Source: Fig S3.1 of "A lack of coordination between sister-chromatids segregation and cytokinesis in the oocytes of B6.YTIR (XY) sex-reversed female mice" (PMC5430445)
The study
The authors compare mature oocytes from XY female mice, which are infertile, with those from their XX littermates, and examine the second meiotic division after the eggs are activated without sperm.

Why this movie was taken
It follows spindle and chromosomes live in one oocyte. The text does not state the genotype of each video; this one is most likely from an XX female (the control). Oocytes were injected at the germinal vesicle stage with mRNAs for β5-tubulin-GFP (green, microtubules/spindle) and a red-tagged histone H2B (chromosomes; called mCherry in the results, mRFP1 in the methods), matured in vitro to metaphase II, then activated with 10 mM SrCl2 in calcium-free medium. Red over green looks orange or yellow. Fluorescence is overlaid on transmitted light in a single panel; parts of neighbouring oocytes show at the edges. Confocal time-lapse, monitored for up to 5 h; frame interval not given, no clock or scale bar seen in the frames supplied.

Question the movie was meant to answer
How do the spindle and chromosomes behave after activation, and where do the chromosomes end up?

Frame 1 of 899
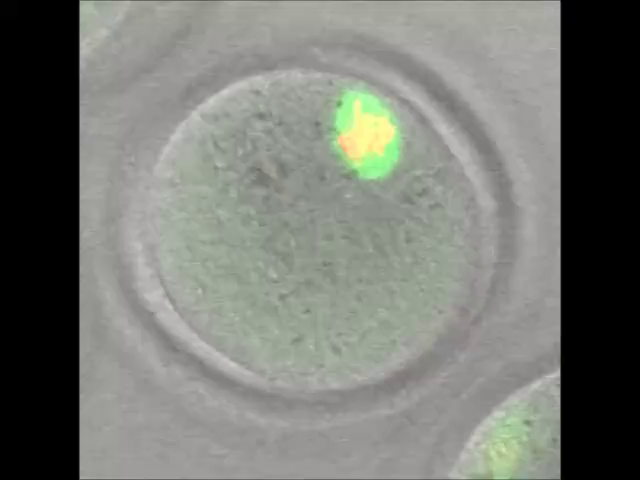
This is a mouse egg inside its zona pellucida, apparently still paused in meiosis II. Its spindle, marked by β5-tubulin-GFP, is built without centrioles and forms a compact, broad-ended oval just beneath the cortex, with its long axis closer to parallel than perpendicular to the nearby membrane. H2B-tagged chromosomes occupy the middle of the spindle as a single mass, with no separated sets, so anaphase has not visibly begun. Their outline is ragged, and one projection reaches toward a pole; this could be imperfect alignment, or a plate seen obliquely. No first polar body is identifiable in this plane.

From other work, Emi2 holds this arrest by inhibiting APC/C, keeping cyclin B–CDK1 active and sister chromatids joined. Strontium substitutes for sperm by triggering calcium oscillations; CaMKII then promotes Emi2 destruction, and APC/C removes securin and cyclin B. Separase cuts the remaining centromeric cohesin, the spindle elongates and usually rotates, and the actin-rich cortex pinches one chromatid set into a second polar body while the egg keeps the other.

The experiment tests whether this egg can do that: separate its chromatids, keep its spindle anchored at the cortex, and divide so unequally. The genotype is probably XX, but this frame cannot confirm it.

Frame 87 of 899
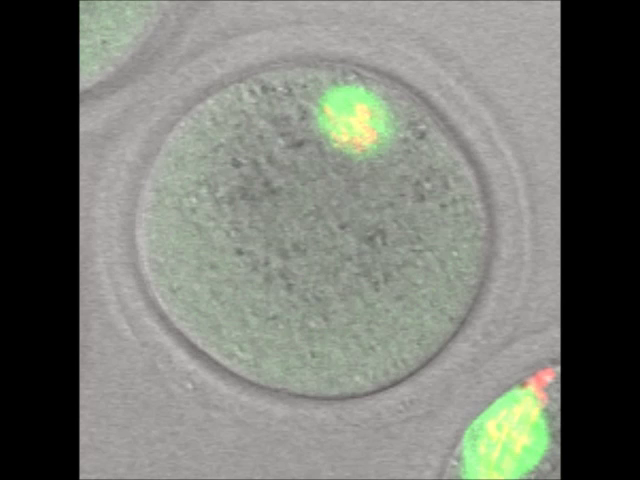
The egg has not visibly left metaphase II: its chromosomes still share one spindle, no two sets have parted, and the cortex shows no furrow or second polar body. The spindle stays beneath the same stretch of cortex, so its anchorage is holding; in mouse eggs generally, this depends on actin.

The spindle has swung to lie along the membrane: its long axis, roughly 40° off the cortex's tangent at the start, is now within about 10° of it. On the way its profile rounded, from about 1.4 to 1.15 times as long as wide, and then partly recovered, and the H2B-marked chromosomes now appear as loose clumps, mostly on the side facing the egg's interior. A spindle tilting through our line of sight would do this more readily than one that collapsed and regrew, though some chromosomes may also be poorly aligned. Because focus passes repeatedly through the egg, and the same chromosomes look massed at one depth and clumped at another, I would not call this scattering anaphase.

The neighbouring egg shows a larger spindle with chromatin streaked along it and more beyond its cortical end. That could be misaligned chromosomes or first polar body chromatin, but the spindle's apparent growth may be largely focal.

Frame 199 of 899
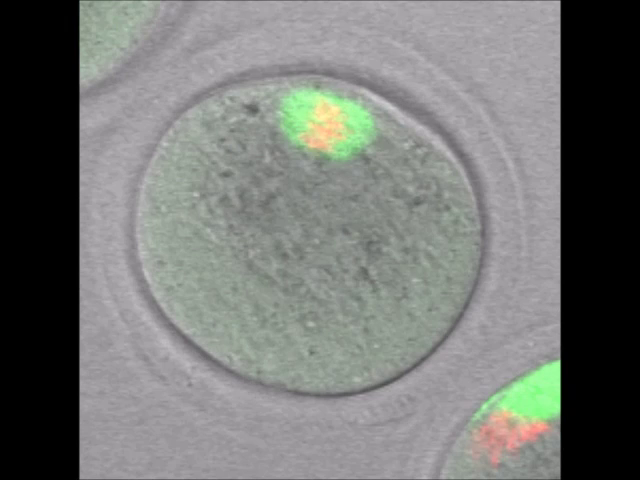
The egg still holds its chromosomes together, but its cortex has begun to respond around the spindle. β5-tubulin-GFP again outlines an oval lying nearly parallel to the membrane, with H2B-marked chromatin in an irregular band across its middle. This favours a tilted spindle over a collapsed one in the previous frame. No two chromatid sets have parted, so anaphase is not evident.

Over the spindle, the surface bulged and a shallow dent formed beside it, persisted, then largely smoothed out. This is probably local actomyosin contraction, which in activated mouse eggs accompanies furrowing, but the dent never cut inward. Part of its appearance may be focal.

The neighbouring egg's chromatin has left the spindle's middle and appeared at both ends, leaving microtubules between, which suggests anaphase. Its earlier streaks may have been segregating chromosomes rather than misaligned ones, although one end could still hold polar body chromatin. If this is anaphase, activation worked there, and the central egg is slower or impeded.

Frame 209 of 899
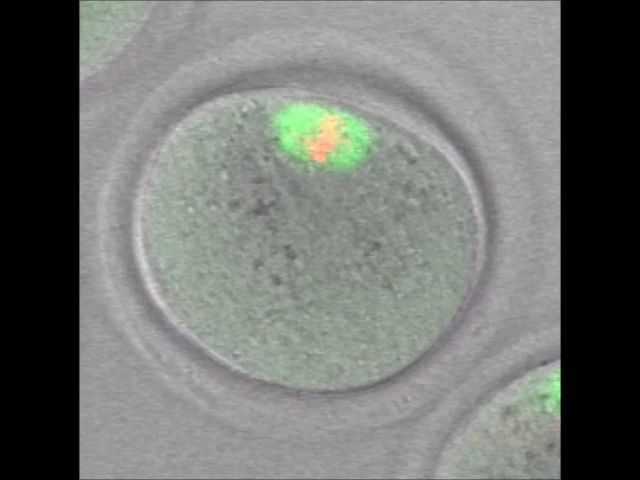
The egg still holds its chromosomes at metaphase, and the plate is now easier to read. H2B marks a narrower band running across the middle of the β5-tubulin-GFP spindle, with a little chromatin straying toward the poles. The spindle also looks slightly longer and slimmer, lying nearly parallel to the membrane. Probably we now see it closer to side-on, although some chromosomes may also have moved into line. Both explanations fit a bipolar spindle whose sisters remain joined, and neither shows anaphase or the rotation that normally precedes polar body release.

The cortex over and beside the spindle looks flatter, with no furrow. Residual actomyosin tension could cause this, but the egg's whole rim changed appearance, so the focal plane has shifted.

That shift probably also explains the neighbour's abrupt loss of most of its spindle and chromatin signal, since chromatin cannot vanish this way. It does not undo the anaphase reading there: over several earlier passes through depth, chromatin lay at both ends of that spindle with only microtubules between. The neighbour has probably segregated its chromatids while the central egg still waits.

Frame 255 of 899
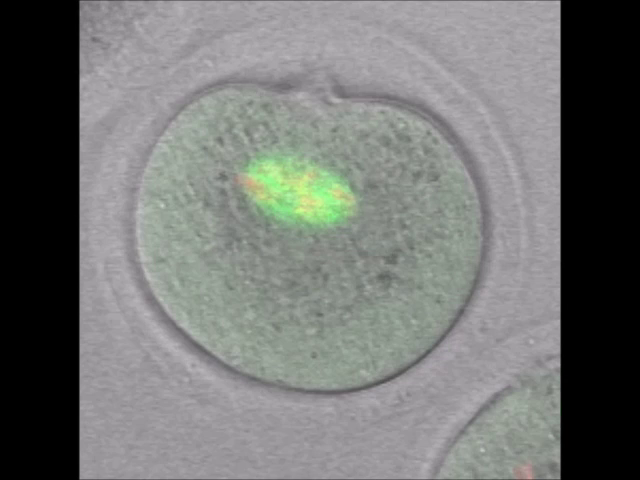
The egg has probably entered anaphase, and its spindle has come away from the cortex. The β5-tubulin-GFP spindle first lengthened by roughly a third, with H2B-marked chromosomes in a broad central band, and began to sink from the membrane. One time point later its middle lies only about a third of the egg's radius from the egg's centre, down from about two thirds; it is somewhat shorter, with chromatin at both ends and more strung between. That fits APC/C-triggered sister separation under way, although a tilted spindle with scattered, unseparated chromosomes could look similar.

The cortex over the spindle's middle has drawn into a ragged notch between two shoulders. In other mouse eggs, RhoA makes such an early furrow opposite the central spindle as sisters part, and its contraction drives cytoplasm inward; the spindle is carried in too when Cdc42- or Arp2/3-dependent attraction of chromatin to the cortex is blocked [PMC8448345]. Here that attraction may be weak or outpaced. The inward shift holds at a matching depth near the egg's widest plane, so focus does not explain it.

My earlier "anchorage is holding" no longer applies. Losing that position threatens polar body release, but inward flow occurs in normal eggs and says little about genotype.

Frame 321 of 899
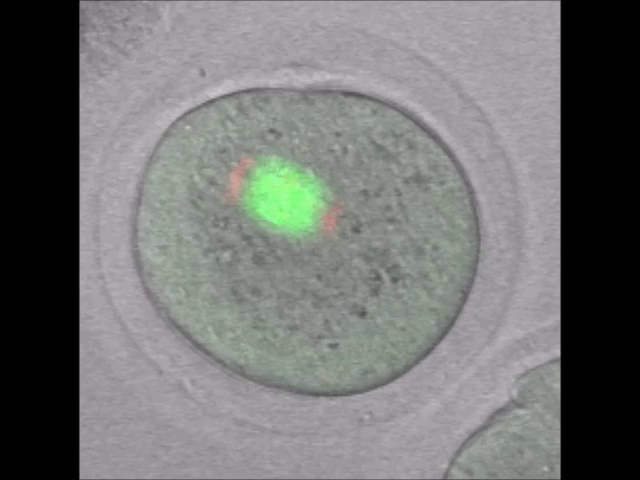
The egg has now clearly separated its chromatids, but deep in its cytoplasm rather than against the cortex. H2B-marked chromatin scattered through the spindle has resolved within one time step into two compact sets, later bar-like and facing each other across dense β5-tubulin-GFP microtubules. This supports anaphase over the tilted-metaphase alternative. Separase has presumably cut the remaining cohesin, and shrinking kinetochore fibres have drawn the sets outward, leaving mainly midzone microtubules between them. Faint early midzone signal could be lagging chromatids or tubulin overlap.

The sets then stop parting and even sit slightly closer, by about 7% at a matching depth, while the microtubule mass becomes shorter and rounder. Spindle elongation has probably ended, although tilt could contribute.

The cortical notch has smoothed out without a lasting furrow or polar body, and the spindle's middle remains about a third of the egg's radius from its centre. If furrow contraction carried the spindle inward, that flow should now be fading; nothing in the movie reports it directly. Chromosome separation is running ahead of division, with both sets still inside the egg. In other mouse eggs too, the sets part before the spindle rotates and the polar body closes [PMC8448345], so this is not yet a failure.

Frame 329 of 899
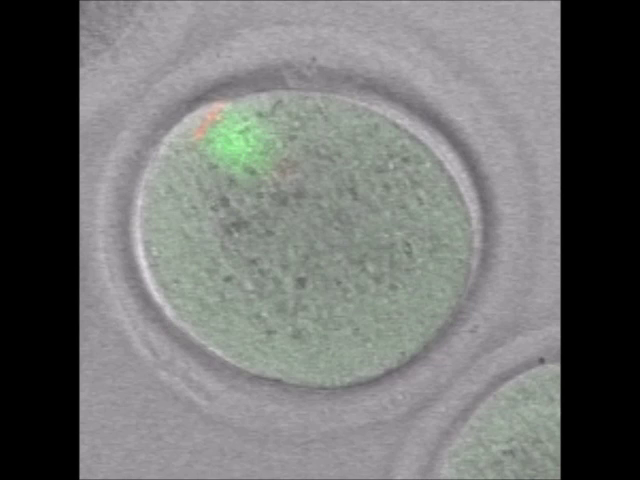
The egg's anaphase spindle now sits against the cortex, end-on to it, in the geometry needed to release a second polar body. One H2B-marked chromatid set lies flat just beneath the membrane, the other points inward, and β5-tubulin-GFP microtubules remain between them. In one time step the spindle has moved outward as a unit by about a quarter of the egg's diameter, turning less than 10° in the plane of view. It has therefore met the cortex mainly by sliding end-first toward it rather than by pivoting. The sets look about a tenth closer together, which a tilted spindle could explain, so its chromatids are not being pulled further apart.

Rolling of the whole egg is unlikely, because a spindle that lay near the egg's centre cannot reach the surface that way. Chromatin-directed actin probably drew it outward: in other mouse eggs, Ran/Cdc42-dependent cortical actin attracts each chromatid set, and this pull persists through anaphase while furrow-driven flow opposes it [PMC8448345]. With the earlier notch smoothed, that pull may now be winning.

Both eggs' rims changed because the view returned to a shallower plane, which also explains the weaker tubulin and inner chromatin. No furrow or polar body is visible yet, so both sets remain inside the egg.

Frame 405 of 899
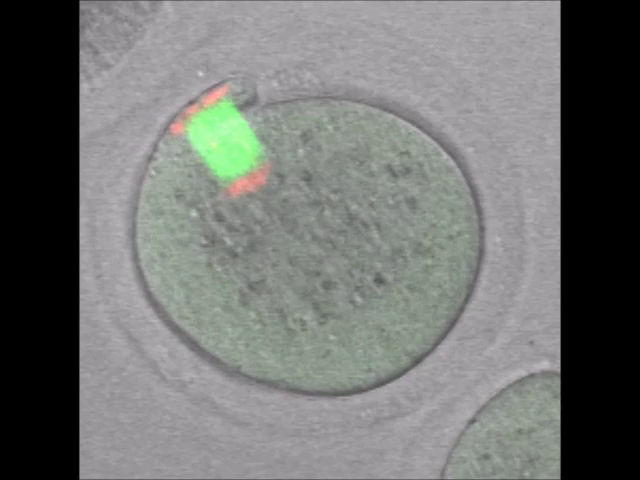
The egg has begun to bud a second polar body. The cortex now bulges over the outer H2B-marked chromatid set, with a sharp notch on one flank and a clear, granule-poor lobe beside the set; the opposite flank is barely indented. Beneath, the spindle has turned by about 25°, so that the inner set swings further around, with no change in the sets' separation. Probably RhoA-driven actomyosin, cued by the midzone and cortical chromatin, is tightening first on one side. In other mouse-egg work, RhoA forms an open half-ring during rotation and closes around the midzone only afterwards [PMC8448345]. The β5-tubulin-GFP midzone remains a broad, unpinched barrel, so cytokinesis is incomplete and both sets still share one cytoplasm.

Because focus passes smoothly through the egg and then resets abruptly, the movie steps through depth at each time point. The bulge is present from the first plane of a new time point and persists through every deeper plane, so it is real and arose within a single time step. The fading and return of the inner set along the way is only depth.

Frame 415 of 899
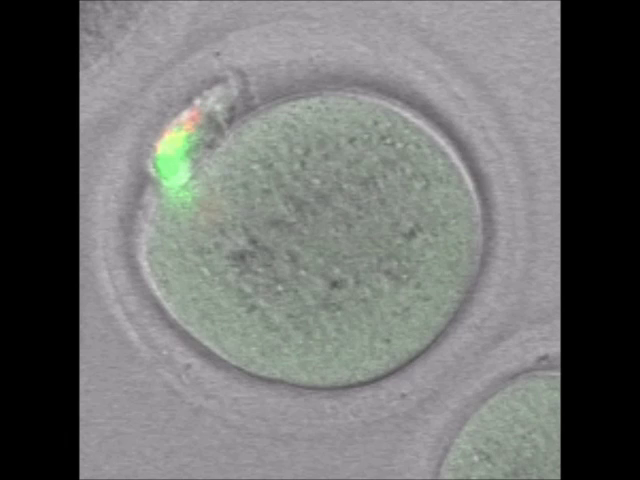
The egg is now pushing out its second polar body, with one chromatid set in the lobe and the other left behind. The one-sided notch of the last note seems to have deepened into a cleft running beneath the lobe, so the egg's surface now curves behind much of it. H2B-marked chromatin lies within this flattened lobe, while β5-tubulin-GFP microtubules extend from it back into the egg at the far end, tapering toward a faint inner chromatin patch. The furrow has probably swept in from one flank, narrowing the midzone and leaning the spindle along the cortex. This supports asymmetric furrowing.

The egg's rim shows that we are at a different depth, which probably explains the inner set's dimness and may exaggerate the narrowing and tilt. The sets' spacing is little changed, so the furrow, rather than further spindle elongation, seems to be driving their partition. Microtubules still bridge the two sides, so I see no evidence of abscission.

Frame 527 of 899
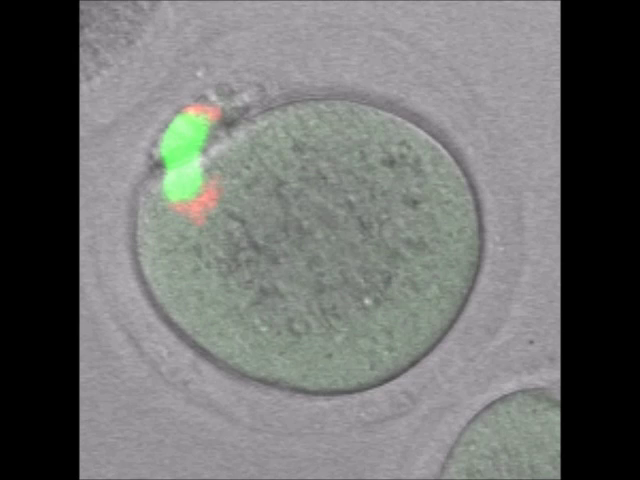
The egg is slowly tightening its cleavage furrow around the spindle, dividing the midzone between itself and the second polar body. The β5-tubulin-GFP barrel develops a shallow waist where the cleft meets it, first clearer on the egg-facing side and then visible on both. So the initially one-sided furrow now seems to act from opposite flanks, probably as RhoA-driven actomyosin constricts and compresses the antiparallel midzone bundles.

The inner H2B-marked set quickly returns at full strength with a change of depth, so its dimness, and most of the tapering I described in the last note, were focal. The waist, however, recurs and sharpens at similar depths.

The two sets stay about equally far apart, with no obvious chromatin between them. The outer set has shifted from the spindle's flank to cap its end, probably as the lobe is remodelled. Thick microtubules still bridge the waist, so abscission has not happened, and neither set has visibly decondensed into a nucleus.

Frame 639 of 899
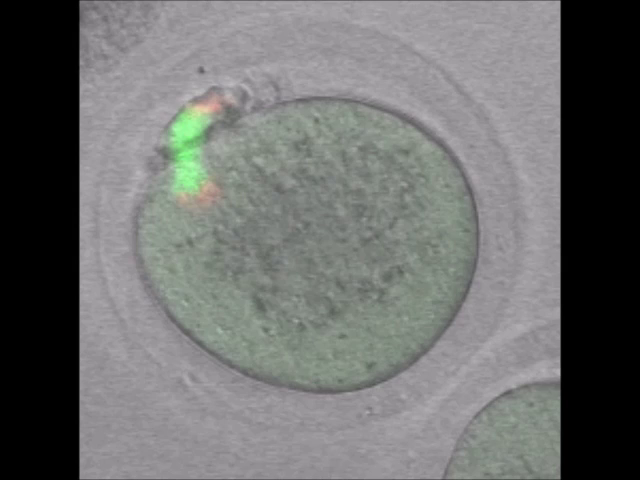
The egg keeps its second polar body tethered by the midzone while slowly tightening the neck between them. Away from the spindle's central plane, the egg's membrane runs unbroken beneath the lobe, so the furrow has already cut between them there. What remains is a neck filled by β5-tubulin-GFP microtubules, probably antiparallel bundles that the actomyosin ring must compact into a midbody.

The waist persists and narrows by roughly a seventh when planes at the same depth are compared, so constriction continues at a slow pace. The spindle ends up much slimmer and dimmer, with a dark band near the waist. That could be early midzone compaction, with dense overlap proteins masking or excluding tubulin, but most of this final thinning is focal, because brighter, broader views recur in between.

The H2B-marked sets hold their distance, one in the lobe and one in the egg, with no stray chromatin visible between. The inner set shifts from pointed to more bar-like, perhaps by depth, but neither swells into a pronucleus. Chromatin is thus partitioned, though abscission is still pending.

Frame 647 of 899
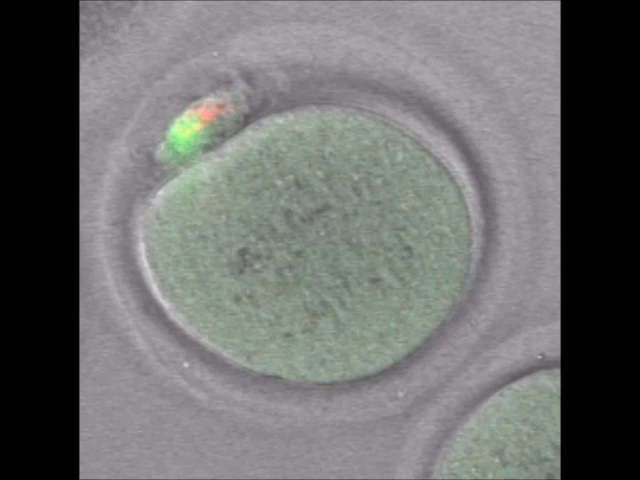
The egg has probably not advanced its division in this short interval. The view has stepped to another depth, as the changed rims of both eggs show, and here the second polar body appears as a closed oval beside a smooth, flattened stretch of egg cortex. This supports the earlier reading that the furrow has already cut beneath the lobe away from the spindle, leaving only a neck of midzone microtubules in another plane.

The polar body holds one H2B-marked chromatid set and a dense share of β5-tubulin-GFP microtubules. A faint tubulin haze just inside the egg is probably the egg's half of the spindle, out of focus. The inner chromatids are likewise out of view, so this is not evidence of abscission or chromatin loss.

The outer set here partly overlies the microtubules, as it has in this shallow plane at earlier time points too, so it spreads over the near face of the spindle as well as capping its end. It remains irregular and condensed, with no nucleus visible.

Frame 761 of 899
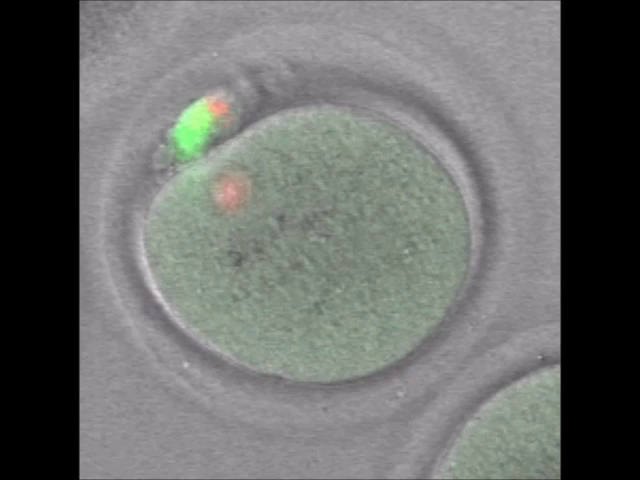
The egg is leaving meiosis and building a pronucleus from the chromatids it kept. The inner H2B-marked set first swells into a bean-shaped mass capping the spindle's end, then rounds up and widens by about a fifth in one time step. It comes off the spindle's end to lie beside it, and is now a sphere slightly deeper in the egg. Depth does not explain this: at a level where the chromatin was absent, then barely detectable, it is now a clear round body, and it has moved inward at each time point.

With cyclin B–CDK1 activity presumably low, phosphatases probably allow chromatin to decondense and a nuclear envelope to form, while import inflates the nucleus. Its paleness in this shallow plane is probably focal rather than dilution of H2B. The envelope itself is unlabelled.

The polar body's chromatids stay small and compact, perhaps because its little cytoplasm supplies few nuclear components. The β5-tubulin-GFP midzone keeps its waist, which narrows further, and the egg's half is slimmer, suggesting compaction toward a midbody. The bridge's absence now is probably focal, so abscission remains unproven. Nuclear reassembly thus proceeds while the spindle remnant persists.

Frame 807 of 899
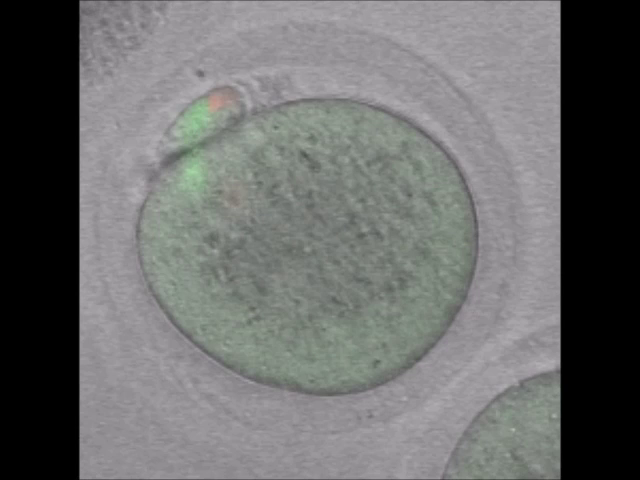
The egg now has a pronucleus lying free of the spindle remnant, while that remnant still links egg and polar body. This interval mostly sweeps through depth in nearly the same state: the pronucleus brightens and then fades as the plane passes through it, so this is not loss of chromatin. At its middle it is a round body with a dense H2B-marked core and a paler rim. The core is probably chromatin still decondensing, and the rim imported histone in nucleoplasm, though out-of-focus light could contribute. It sits beside the egg's half of the spindle, whose blunt end no longer carries chromatin.

The β5-tubulin-GFP bridge returns, continuous through a waist at the cleft, confirming that its absence in the last note was focal. The furrow has probably compressed the midzone there, but abscission remains unproven; the final separation into two dim halves is at a different depth. The polar body's chromatids stay compact, so the two sister sets now have clearly different fates.

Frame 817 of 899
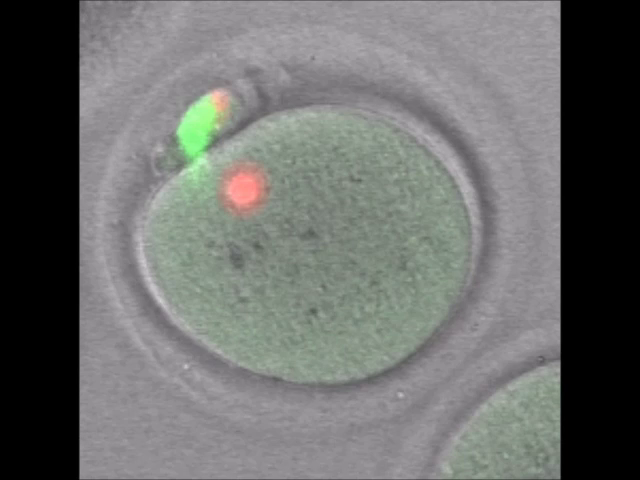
The egg's pronucleus has grown and moved further from the spindle remnant. The view has stepped to a shallower depth at a new time point, and the pronucleus returns at full strength, confirming that its fading was focal. It also fills this shallow region far better than on the last pass, is about a tenth wider than its widest earlier view, and lies further inward by roughly a quarter of its diameter, while the remnant has stayed in place. In other mouse eggs, actin launches new pronuclei from the surface and a dynein-driven microtubule network carries them toward the centre [PMC7864974]; something similar probably acts here. It is a single round body, with H2B concentrated in a smooth core and a paler rim. No second nucleus is visible in the egg. The even core shows no H2B-poor nucleolar bodies, which mouse pronuclei normally develop, so the nucleus may be immature, or the saturated signal may hide them.

The β5-tubulin-GFP bridge narrows to a neck at the cleft, dense on the polar body side but only a faint, flaring stub in the egg, probably because that half lies deeper. Tubulin still appears to cross the neck, so abscission is not shown. The polar body's chromatids remain compact along its spindle remnant.

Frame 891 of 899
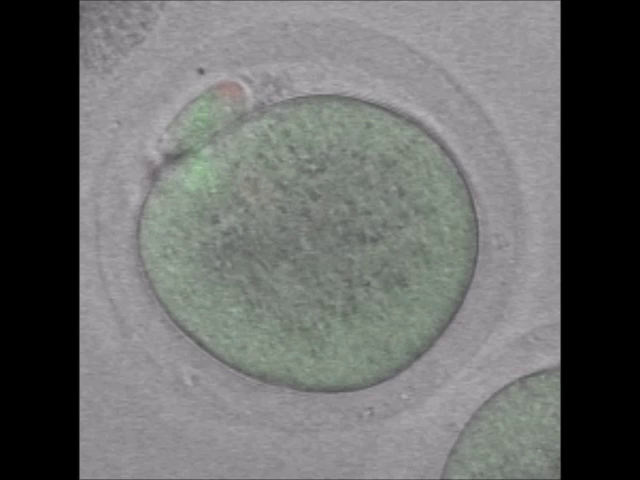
The egg ends the movie with its inherited chromatids in one pronucleus and the sister set expelled in the second polar body. Compared at its brightest planes, the pronucleus is slightly larger, its H2B-rich core is fuller, and it sits further from the spindle remnant. This suggests that nuclear import and chromatin decondensation continue while the nucleus keeps migrating inward, though the size gain is small enough for depth to contribute. Its near-disappearance in the last plane is focal, not chromatin loss.

The egg's half of the β5-tubulin-GFP remnant returns as a solid, blunt stub in other planes, so its earlier faintness was depth. Tubulin still crosses the waist on the later pass; the dim, separated halves now seen are off-plane, leaving abscission unproven. Persistent midzone bundles probably hold the cells together while the nucleus reforms.

The polar body's chromatids remain compact. Without sperm, the egg has completed anaphase and made a single, presumably haploid, maternal pronucleus. This fits the likely XX control but cannot establish genotype or correct chromosome number.

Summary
An activated mouse egg must separate sister chromatids on a spindle beside its cortex, then divide very unequally. At frame 1, this egg held H2B-marked chromatin as one mass within a subcortical β5-tubulin-GFP spindle, consistent with metaphase II arrest. In other work, strontium-induced calcium oscillations lead to Emi2 loss and APC/C activation. By 87 the spindle lay nearly parallel to the membrane. It lengthened by about a third before frame 255, when the cortex was notched, chromatin was spread along the spindle, and the spindle had sunk to about a third of the radius from the egg's centre. Two sets were clear well before 321. By 329 the spindle had moved back out as a unit and met the cortex end-on. A lobe budded by 405 while the spindle turned about 25° more, and at 415 a cleft undercut it, probably driven by actomyosin. The midzone gained a waist by 527 that then narrowed slowly. Between 647 and 761 the inner set became a pronucleus, which grew and moved away from the spindle remnant, while the polar body's set stayed compact. Tubulin still crossed the waist shortly before 891, so abscission was not shown. The movie steps through several depths at each time point, so brief signal losses are not events.

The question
After activation, the spindle elongates, separates the chromatids, sinks inward, returns to the cortex and ends up pointing at it, where its midzone is pinched between egg and second polar body. One chromatid set goes into the polar body; the other stays and forms a single pronucleus. The movie answers this clearly for final location: frames 321 (two sets), 405 to 415 (budding), 527 (one set on each side) and 761 to 817 (pronucleus) show it. Its inward and outward movements between 255 and 329 hold at matching depths, but each takes only about one time step, so their paths and causes are not resolved. It cannot show exact chromosome numbers, abscission or genotype; normal division fits XX but does not prove it.

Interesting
First, the cortex notched over the spindle's middle around frame 255, then smoothed before the lasting furrow. In other mouse eggs, RhoA makes an early furrow opposite the central spindle that helps trigger rotation [PMC8448345]. I am confident of the notch, unsure that it is that furrow. Imaging active RhoA and myosin here, with local ROCK inhibition, would test this.

Second, the anaphase spindle left the cortex almost for the egg's centre and then came back to release a polar body. In other work, spindles that relocate inward when cortical attraction is blocked do not release one [PMC8448345]. I am confident of the excursion, not of its cause; cortical attraction may have been only briefly outpaced by furrow-driven flow. Flow measurement in fast, full-depth stacks, with partial Arp2/3 inhibition, would test it.

Third, the egg built a nucleus while the polar body's chromatin stayed compact, although midzone microtubules still linked them. Limited nuclear components or a barrier at the neck could explain this. I am confident of the difference, not the cause. Nuclear-import and lamin reporters, plus photobleaching or dye transfer across the neck, would test it.

